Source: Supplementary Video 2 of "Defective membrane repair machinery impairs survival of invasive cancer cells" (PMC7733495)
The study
The authors culture MDA-MB-231 human breast tumour cells on glass, with or without a coating of collagen I fibrils, film them, and ask how the cells move, whether their plasma membrane is damaged, and what annexin proteins do in its repair.

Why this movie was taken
It is the condition without collagen I, to be compared with a matching movie of cells on collagen I. The cells are unmodified and carry no dye. It is a single phase-contrast view, so brightness is optical contrast and not a fluorescent marker. The study used glass-bottom dishes with a square-patterned coverslip carrying an alphanumeric code; the large fixed outlines in the background are probably part of that pattern. Cells were kept at 37 °C. The methods give one image per minute for 2 h unless otherwise indicated; this file has 136 frames and no printed clock, so exact timing is unsure. Field width 550 µm (about 1 µm per pixel); playback 10 frames per second.

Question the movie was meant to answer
Without collagen I, what shapes do the cells take, and how, if at all, do they move over time?

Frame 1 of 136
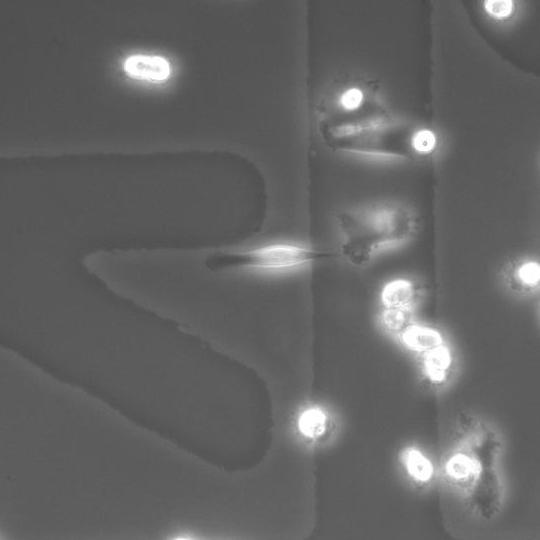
These are MDA-MB-231 cells, mesenchymal-like human breast tumour cells that normally crawl singly. In such cells, actin polymerisation pushes out a thin lamella, integrins grip whatever matrix protein coats the surface, and myosin contraction brings up the body and rear. On uncoated glass they lack collagen I fibrils to hold or align along, so adhesion probably depends on proteins adsorbed from serum or secreted by the cells. The film asks what shapes and movements remain under these conditions, as the baseline for cells pulling on collagen and possibly damaging their membranes.

At the start the population is mixed. Many cells are rounded and tall, shown by their intense phase halos, so they have little contact with the glass; some form a short chain in the centre. They could be poorly attached, in mitosis or dying, and the elongated one at upper left might be a dividing cell, but one frame cannot decide. A few cells have clearly adhered: one is a bipolar spindle about 130 µm long with thin processes at both ends, and others spread broad, thin sheets with dark, irregular margins that look like ruffling lamellae. At lower right, ruffles form a crescent with a notch midway along it; this could be one polarised cell or two spread cells side by side, and movement is still to be shown.

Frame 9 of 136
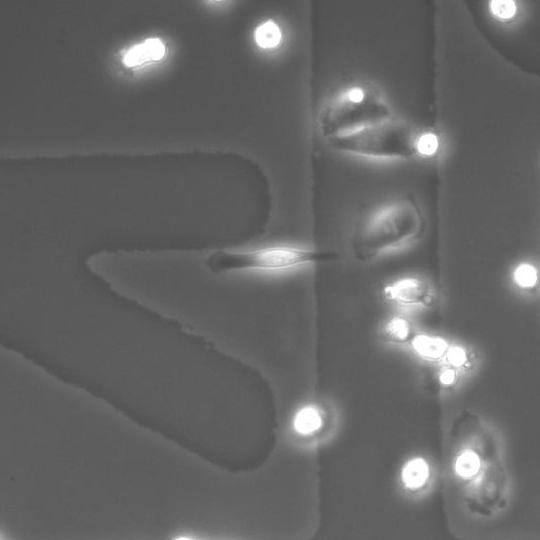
The attached cells are remodelling their edges far more than they are travelling. The spread cells' dark ruffles shift around the margin within a few frames, consistent with short-lived bursts of actin polymerisation. At lower right, the notched crescent of ruffles is resolving into what look like two adjoining spread cells, each with its own thicker centre and its own ruffles at the outer end, so it is better read as two cells without a clear front than as one polarised cell. The spindle cell keeps both processes and stays in place.

Several rounded cells are alive and testing the glass. The lone cell below the spindle pushed out a broad ruffling lamella, shifted it around its body, then rounded up again, probably because contraction outcompeted weak adhesions. In the central chain, the top cell briefly extended and withdrew a lamella; by now the chain has loosened and small, bleb-like bulges appear at its two end cells. A round cell entering from the top moved tens of micrometres in about four frames without a visible lamella, perhaps drifting loosely attached. The upper-left pair of lobes remains joined, so division is still unproven.

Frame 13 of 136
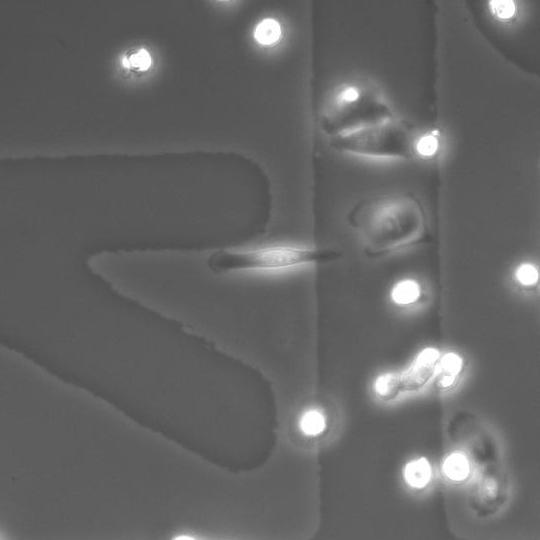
The central chain behaves as a loosely anchored string of cells held together more firmly than it is held to the glass. Its top cell briefly touches the next cell, then separates and rounds up, losing its bleb-like bulges. The cell below it swings about 40 µm away in a single frame and keeps moving, while the chain pivots around the pair at its other end. That jump is too fast for ordinary crawling, so an adhesion probably gave way and tension or fluid drift carried the cells. The middle cell then elongates and loses some of its phase halo, suggesting it is flattening.

The upper-left lobes draw together, shortening from about 45 to 30 µm, which gives no support for a division nearing completion. The spread cell above the chain becomes less elongated and fans thin lamellae out on several sides, spreading without choosing a front. The round cell beside the lower-right spread cell shifts about 12 µm, briefly showing a small protrusion. The spindle stays put.

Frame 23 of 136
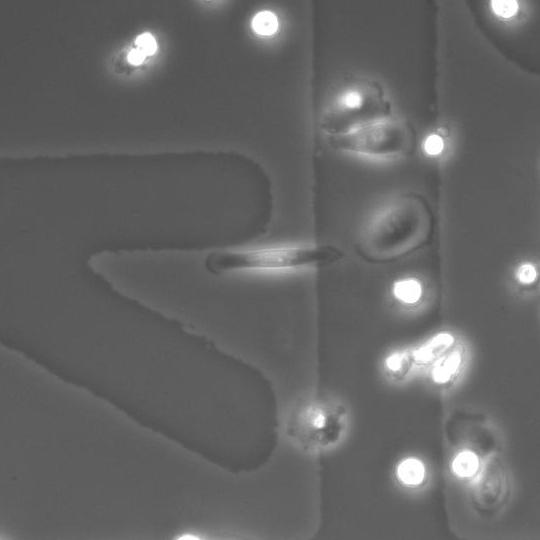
The lone round cell below the spindle now makes its second attempt to spread, and this one covers ground on all sides. A faint skirt surrounded it for several frames; then, within about two frames, its bright body shrinks and dark ruffles fill a zone roughly 55 µm wide. This probably means that actin-driven protrusion is gaining over cortical contraction, with cell volume passing from the tall body into a thin lamella. Whether it holds is unknown, as it lost its first one.

The spread cell above the chain does the reverse at its edge: it withdraws its irregular lamellae and settles into a smoother oval, so protrusion there has quietened without detachment.

In the chain, the cell at one end stretches out alongside its neighbour. Both stay bright, so the flattening suggested earlier for the middle cell did not last. The upper-left lobes turn back and forth together, still joined, while the smaller lobe pushes dark ruffles onto the glass beneath it; that lobe is therefore alive and probing, and the pair probably pivots on this small foothold. The spindle slightly widens one tip but does not travel.

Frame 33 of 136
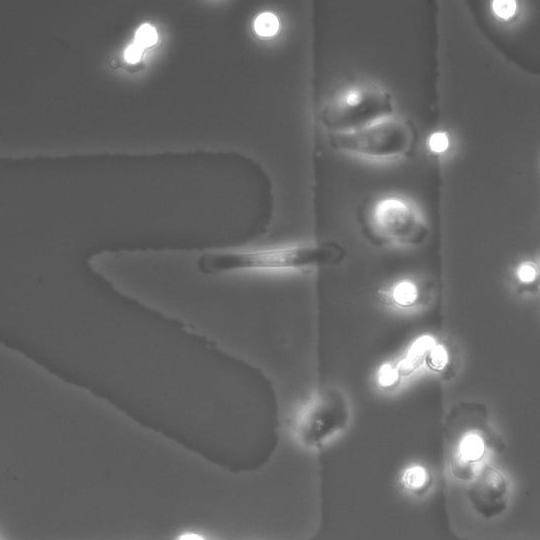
The balance between spreading and contraction now tips in opposite directions in two separate cells. The lone cell below the spindle has kept its second spread: its bright central body fades and its ragged ruffles merge into a flatter oval about 60 µm across, so adhesion is probably holding this time. The spread cell above the chain loses ground. Its smooth oval draws in over a few frames and a bright, taller body rises inside a narrow ruffling rim. The earlier quiet edge was therefore followed by retraction, probably actomyosin contraction on weak anchorage; early mitotic rounding is possible but unproven.

In the chain, the folded end cell draws up abruptly against its neighbour, then shows a small dark ruffle; the opposite end cell briefly extends and withdraws one. Contacts still hold the chain together, while its detached top cell grows a granular, bleb-like bulge on one side from about frame 25. At lower right, the round cell beside the spread pair elongates from frame 25 and puts out a small dark lamella.

The spindle lengthens by roughly 10 µm, mostly at one tip, while its body stays put: protrusion without translocation. The upper-left lobes keep swivelling, still joined.

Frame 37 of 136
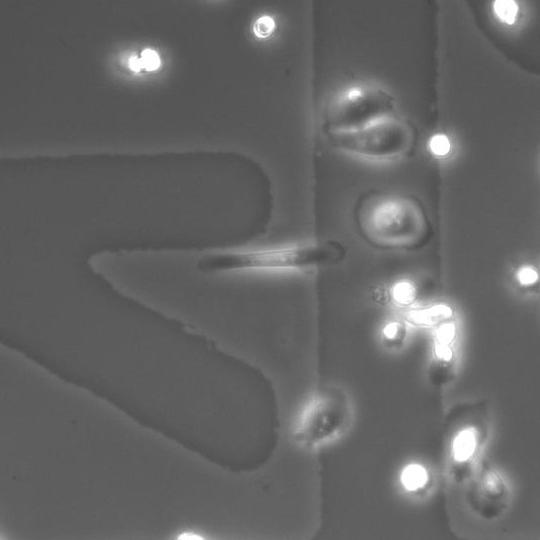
The chain swings again, this time around a visible foothold. The folded end cell unfolds into an elongated, two-lobed shape, while the dark ruffle at its tip stays nearly fixed on the glass, so this lamella is probably the anchor. The opposite end cell is carried about 45 µm over four frames, roughly half of it in one step. That suggests tension or drift moving poorly attached cells, with little self-driven crawling. It then puts out its own small dark protrusion, and its link to the middle cell looks narrower. The middle cell swings up close to the detached top cell, though contact is unclear; the top cell's granular, bleb-like bulge enlarges on the same side as before.

The spread cell above the chain flattens again, its tall body dimming inside a smooth, continuous rim about 70 µm wide. This reversal makes mitotic rounding less likely and favours fluctuating contraction. The cell below the spindle keeps its spread, and the spindle stays put. The upper-left lobes swivel and draw together.

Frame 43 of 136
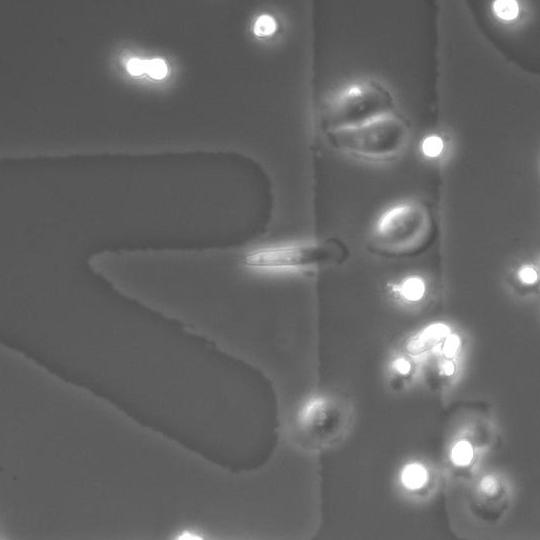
The spindle cell finally lets go at one end. Its rear process creeps inward at first, then recoils about 25 µm in the last frame, for a total near 45–50 µm, while the opposite tip and its crescent-shaped lamella stay put. A slow slide ending in a snap suggests that myosin tension overcame the rear adhesions while the front ones held. Tail release is one step of crawling, but the front barely advances, so the cell mainly shortens.

The spread cell above the chain contracts just as abruptly, pulling in mostly from the side facing the spindle and raising a tall, bright body there. The cell below the spindle also draws its body up within a faint skirt, so its second spread is only partly holding.

The chain folds into an arch around the same foothold, which supports its role as anchor. The middle cell swings clear of the top cell, whose granular bulge shrinks, and the free end cell now shows a small dark protrusion. The upper-left lobes lengthen again into a dumbbell, still joined.

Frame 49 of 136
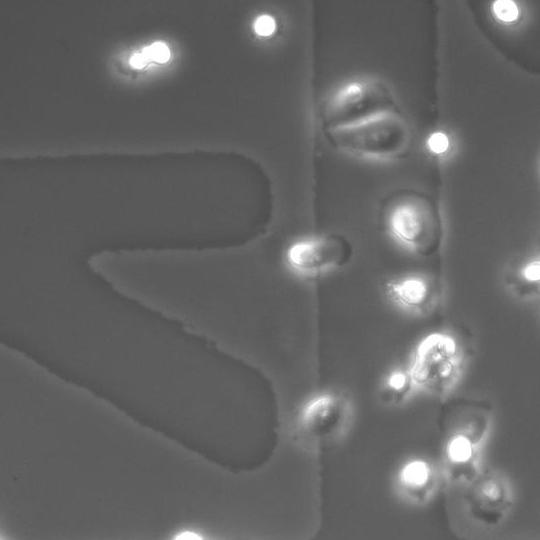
The former spindle completes its rear retraction while its front stays anchored. The released end pulls in about 43 µm more, in two quick steps of roughly 22 and 12 µm separated by a slower slide, then stops. The crescent lamella advances only 2–3 µm, so the cell becomes a short, thicker oval about 65 µm long with a tall bright rear. The stepwise recoil suggests successive adhesion groups failing under myosin tension. The body is drawn toward the front, but this is retraction with almost no leading-edge advance.

The chain's anchor changes hands. The original foothold cell loses most of its dark ruffle after frame 43 and folds, flattening, beneath the arch, which closes into a compact cluster. The opposite end cell, until now the one being carried, spreads a two-lobed dark ruffle and becomes the new foothold; it holds until the final frame, when cell and ruffle slip about 9 µm, so this grip is also weak.

The spread cell above the chain rises briefly, then regrows a rim, again favouring fluctuating contraction over mitosis. One upper-left lobe puts out a small dark protrusion again, after several frames without one.

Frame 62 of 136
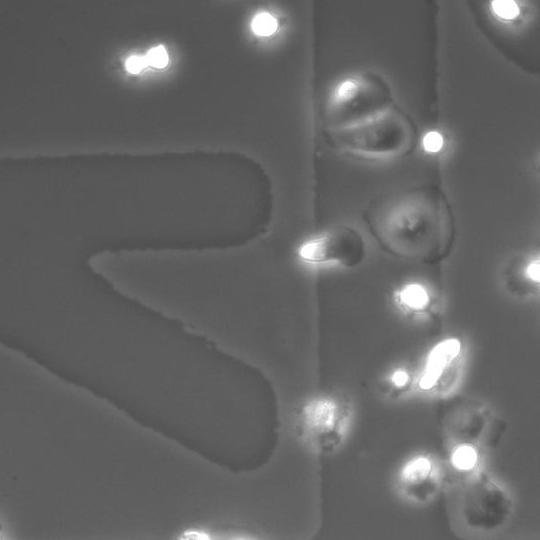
The former spindle cell now crawls, completing the step its tail release had left unfinished. Its lamella widens into a fan about 40 µm across and advances steadily by some 12 µm after about frame 53. The rear holds until about frame 58, then slides forward by nearly the same amount. Front first and rear second fits actin protrusion followed by myosin-driven retraction, so unlike the earlier shortening, this is real translocation.

The spread cell above the chain expands on all sides from roughly 60 to 90 µm wide, its tall body sinking into a thin disc. That makes mitotic rounding unlikely; without a dominant front, it spreads while hardly travelling.

In the cluster, a cell flattens into a thin sheet while the bright bodies beside it straighten into a rod about 60 µm long; the foothold stays put, so the anchor has regained its grip. The lower-right cell and the one below the crawler also flatten and ruffle. The upper-left lobes remain joined.

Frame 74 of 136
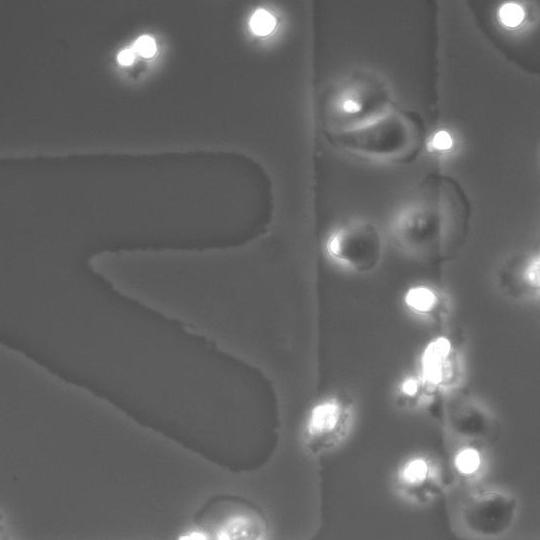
Two attached cells now show sustained, directional crawling. The former spindle repeats its cycle: its front advances about 16 µm while the rear, this time moving along with it, slides in about 30 µm. It shortens to a compact fan roughly 53 µm long, suggesting that rear adhesions now turn over continuously and no longer hold and snap.

The spread cell above the chain breaks its symmetry, so the lack of a front I described no longer applies. Its lamella advances steadily by about 15 µm on the side away from the former spindle, forming a smooth crescent, while the opposite edge draws in by nearly 30 µm and the centre shifts about 9 µm. Protrusion and contraction have probably separated to opposite ends. A third cell pushes a broad, smooth lamella into view at the bottom edge, by spreading or crawling.

Others remain indecisive: the lone cell below the former spindle rounds up, then ruffles again. The cluster compacts, and its foothold cell is pulled inward about 13 µm. The upper-left lobes stay joined.

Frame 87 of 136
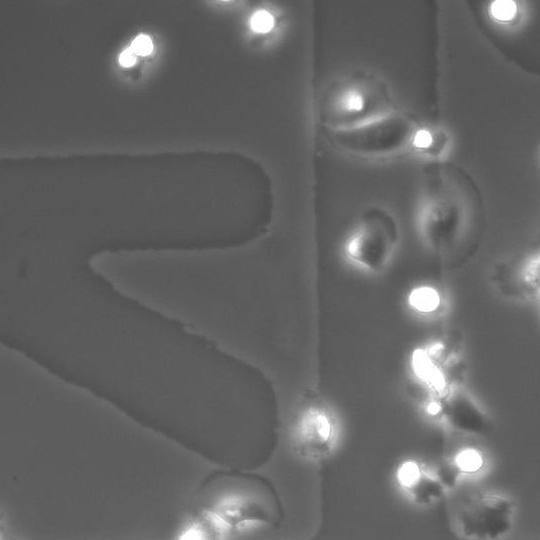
Coordinated crawling now dominates three of the spread cells. The cell above the chain has become a broad half-moon lying across its path: its front advances about 13 µm, its rear draws in by roughly 25 µm, and its body moves forward. This keratocyte-like shape suggests actin protrusion along a wide front coupled to steady rear contraction. The former spindle brings its bright rear forward by nearly 20 µm while its lamella shifts around one side, so it is turning as it travels. The bottom-edge cell advances its smooth lamella by about 25 µm and its body follows, favouring crawling over spreading alone.

The lone cell below the former spindle instead draws its body into a ball near frame 81, leaving only a faint arc of lamella on one side, then ruffles again around its margin. In the cluster, the small cell at the foothold swings about 30 µm over to the flattened cell by about frame 78, so that anchor has probably failed again. Near the top, a round cell meets a spread neighbour, whose lamella narrows at the contact, possibly through contact inhibition. The upper-left lobes stay joined.

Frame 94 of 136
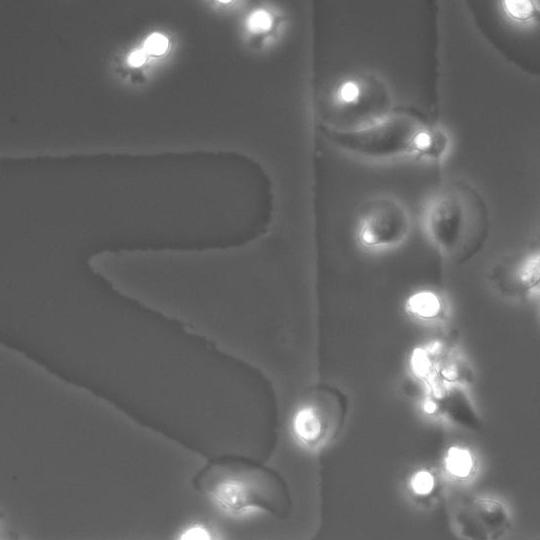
A fourth cell finds a front: the lone cell below the former spindle, after its repeated failed spreads, breaks symmetry. Its all-round ruffles shrink by about frame 91, and one smooth lamella then grows on a single side, leaving the tall body at the opposite end. Protrusive actin has probably concentrated at one edge while contraction holds the rest in; net crawling is still to be shown.

The former spindle moves about 12 µm toward the half-moon cell, rounding its outline after its turn. The half-moon's front gains only about 5 µm as it narrows sideways. The bottom-edge cell advances nearly 15 µm, and its trailing edge clears the bright neighbour behind it, confirming crawling.

Two round cells beside the lower-right cell pull back the dark ruffles they had extended toward each other, one abruptly by frame 90 and the other gradually through frame 94, and their bodies end closer together. In the cluster, the bright rod breaks up abruptly near frame 93, perhaps as one cell flattens. The upper-left lobes shift together, still joined.

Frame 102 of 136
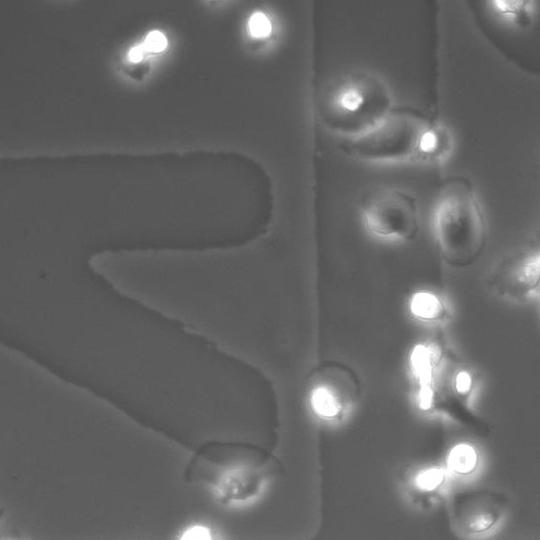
The lone cell below the former spindle now crawls, confirming the polarity it had only begun to show, but it changes direction to do so. Its one-sided lamella shrinks to a small ruffle by frame 98, then a new smooth one grows on an adjacent side. The tall body follows, for about 30 µm overall. Its actin front is therefore easily lost and rebuilt, while contraction keeps pulling the body along.

The half-moon loses its asymmetry: its rear draws in by about 10 µm without front advance, leaving a narrow oval. Since the former spindle edges toward it, contact could be involved, but a spontaneous stall is equally possible. The bottom-edge cell keeps crawling, its front gaining about 15 µm.

The lower-right cell exchanges ragged ruffles for one smooth edge opposite its bright body, an early sign of polarity. In the cluster, the flattened wedge narrows to a thin process as a small body beside it becomes taller, suggesting contraction. The upper-left lobes remain joined.

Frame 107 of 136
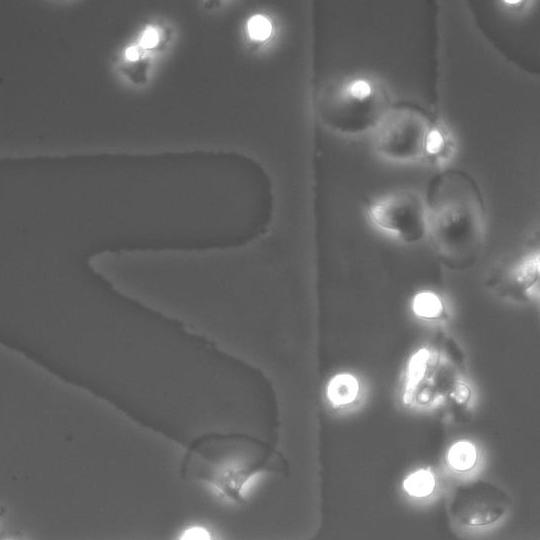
The lone cell below the former spindle loses its front altogether. Its lamella shrinks to a faint ruffle by frame 104 and is gone by frame 105, leaving a smooth sphere about 20 µm from where its body began. Cortical contraction has probably outcompeted weak adhesion again, so its crawling was only an episode.

The half-moon instead re-spreads, widening by about 10 µm mainly toward the former spindle, whose lamella advances until the two edges meet or nearly meet. This weakens my suggestion that contact caused the stall. The bottom-edge cell keeps crawling: its front gains about 10 µm as its rear narrows to a point.

Near the top, the spread neighbour's long arm beneath the other flattened cell pulls in by roughly 35 µm after frame 105, suggesting adhesion release. In the cluster, the thin process retracts after frame 104, then ruffles spread around the bodies. One lower round cell loses its ruffles and separates from its partner.

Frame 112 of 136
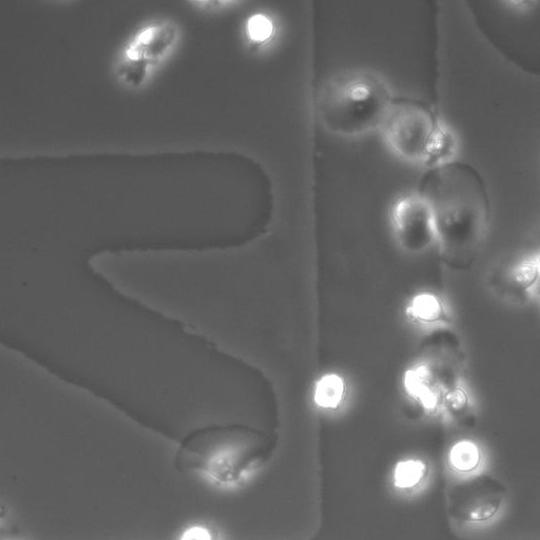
The former spindle releases its tail again while its front is pressed against the half-moon cell. Its pointed rear holds through frame 108, then pulls in, about 25 µm in all, leaving a compact oval whose front gains far less. Myosin tension has probably broken the rear adhesions while the neighbour limits advance. The half-moon keeps its broad shape, extends about 9 µm along one end, and advances its edge beside the contact by about 10 µm, so it keeps protruding next to its neighbour.

The bottom-edge cell does the same without a neighbour: its narrow tail snaps in around frame 109, by roughly 16 µm, while its smooth front gains about 7 µm, so its crawling includes abrupt tail release and is not purely steady rear contraction.

The upper-left lobes, long weakly anchored, start to spread: one loses part of its bright height as ruffles appear at the opposite end from the existing protrusion. In the top pair, the bright body sinks into a rounder disc, indicating flattening, and the small round cell touching its partner also loses its halo by frame 112 and puts out dark ruffles. The lone cell stays rounded, shifting about 15 µm with a bumpy outline but no lamella. In the cluster, the rod folds around frame 111 as a dark lamella widens nearby.

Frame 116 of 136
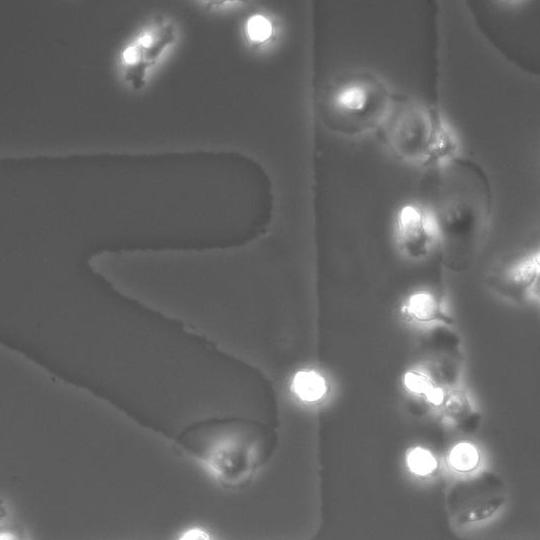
The lone cell below the former spindle stays rounded yet keeps changing position, so travel and spreading have separated. It shifts about 21 µm in four frames without a lamella, while small bulges come and go: several at frame 114, one blunt corner at frame 115, nearly round by frame 116. This fits blebbing, in which cortical contraction raises pressure and pushes membrane outward. A lower round cell also turns bumpy and moves about 18 µm back toward its partner. The two cells travel in different directions, which argues against uniform fluid drift, though blebs driving the motion remains unproven and early death is possible.

The bottom-edge cell advances its smooth front another 7 µm while its rear narrows but hardly advances, so protrusion leads again after the tail snap. The former spindle narrows and ruffles at one end, making little headway beside the half-moon. In the top pair, the body flattens until frame 114, then abruptly rises within a persistent rim, probably from contraction. The upper-left lobes keep ruffling at both ends, still joined.

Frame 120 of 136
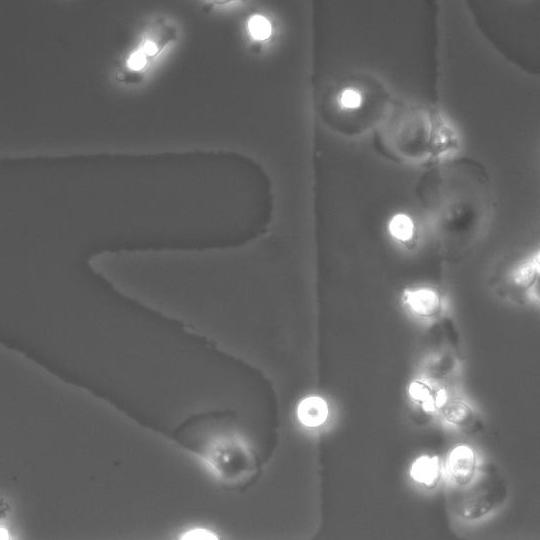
The former spindle gives up its adhesion and rounds, ending its crawling for now. Its ruffling end shrinks over about two frames, leaving a sphere roughly 28 µm across that has drawn away from the half-moon; contraction has probably outpaced protrusion. The half-moon's edge on that side only wavers by a few micrometres, much less than it advanced while the two cells were pressed together, so its spreading does not depend on the neighbour leaving.

The lone cell travels another 28 µm or so without a lamella: its outline has low corners at frame 117, swells into a broad bulge at frame 118, then becomes smooth as the cell stops by frame 119. Movement and bulging end together, which fits a bleb-assisted motion, but loosely tethered drift remains possible. The lower round cell stays bumpy but shifts back and forth. Its smooth, round partner abruptly elongates at frame 120 and loses brightness, which could be the onset of flattening or, as it had been a sphere without ruffles, anaphase elongation.

The bottom-edge cell's front gains about 7 µm on one side but withdraws on the other, suggesting a turn. The cluster's top cell retracts its dark process at frame 120, and the upper-left lobes stay joined as their ruffles shrink.

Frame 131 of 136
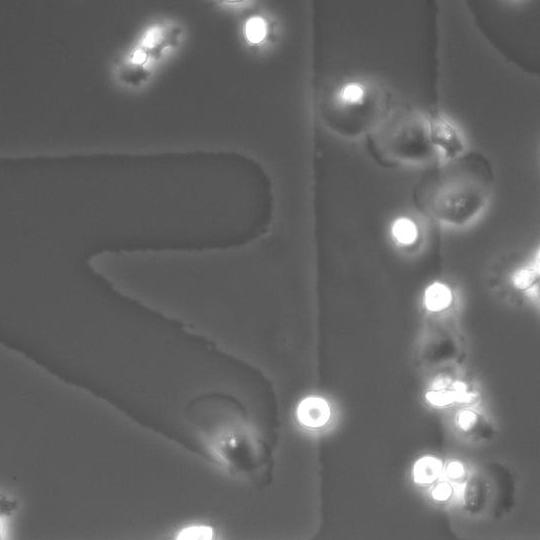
The partner of the lower round cell divides. The body that elongated at frame 120 pinches in the middle at frame 121, shows two similar lobes joined by a narrow bridge at frame 122, and is two separate bodies by frame 123, each becoming a compact bright body about 18–20 µm across by frame 131. This sequence fits anaphase elongation followed by cleavage by an actomyosin ring, in a cell that had been round and without ruffles for some thirty frames. The daughters come to lie against the lower-right spread cell, whose thick centre becomes a narrow band beside them while its lamella widens on the far side. The lower round cell largely loses its bumps by about frame 124 and stays intact, making early death less likely.

The half-moon regains polarity: its rear draws in by roughly 35 µm, mostly after frame 127, while the opposite edge advances about 6 µm. The bottom-edge cell carries front and body forward by some 15–18 µm on a new heading, supporting the turn.

The former spindle and the lone cell stay rounded and nearly stationary. The cluster's top cell rounds up by frame 124. One upper-left lobe flattens and ruffles, still joined to the other.

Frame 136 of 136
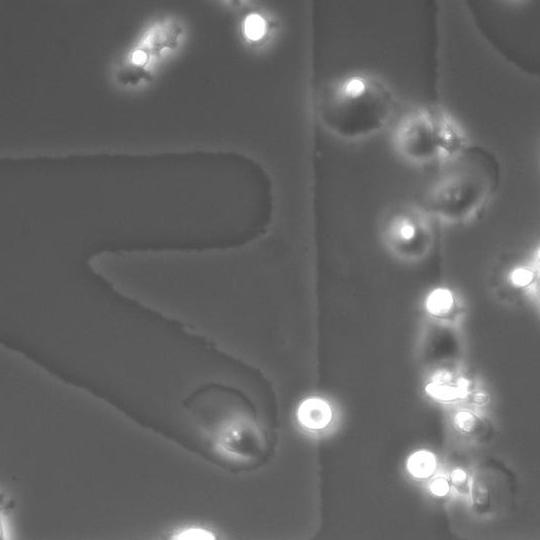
The former spindle cell ends its rounded pause and spreads again: over five frames its bright body shrinks steadily inside a growing skirt about 45–50 µm wide, with no front yet. Its rounding was therefore reversible, and adhesion is probably regaining ground over cortical contraction. The lone cell stays spherical and still.

In the top pair, the spread neighbour withdraws the lamella beneath its partner by about 25 µm and becomes taller, while the partner's disc widens toward the vacated space, as if the contact had held its edge back, though one coincidence cannot show cause. The bottom-edge cell advances its smooth front about 8 µm as its rear corner draws in. The half-moon's front gains about 6 µm with its rear following.

The two daughter cells stay separate, and one upper-left lobe flattens further, still joined to its rounder partner.

Overall, without collagen I these cells alternate among rounding, all-round spreading and short-lived, fan-shaped crawling; membrane damage cannot be judged here.

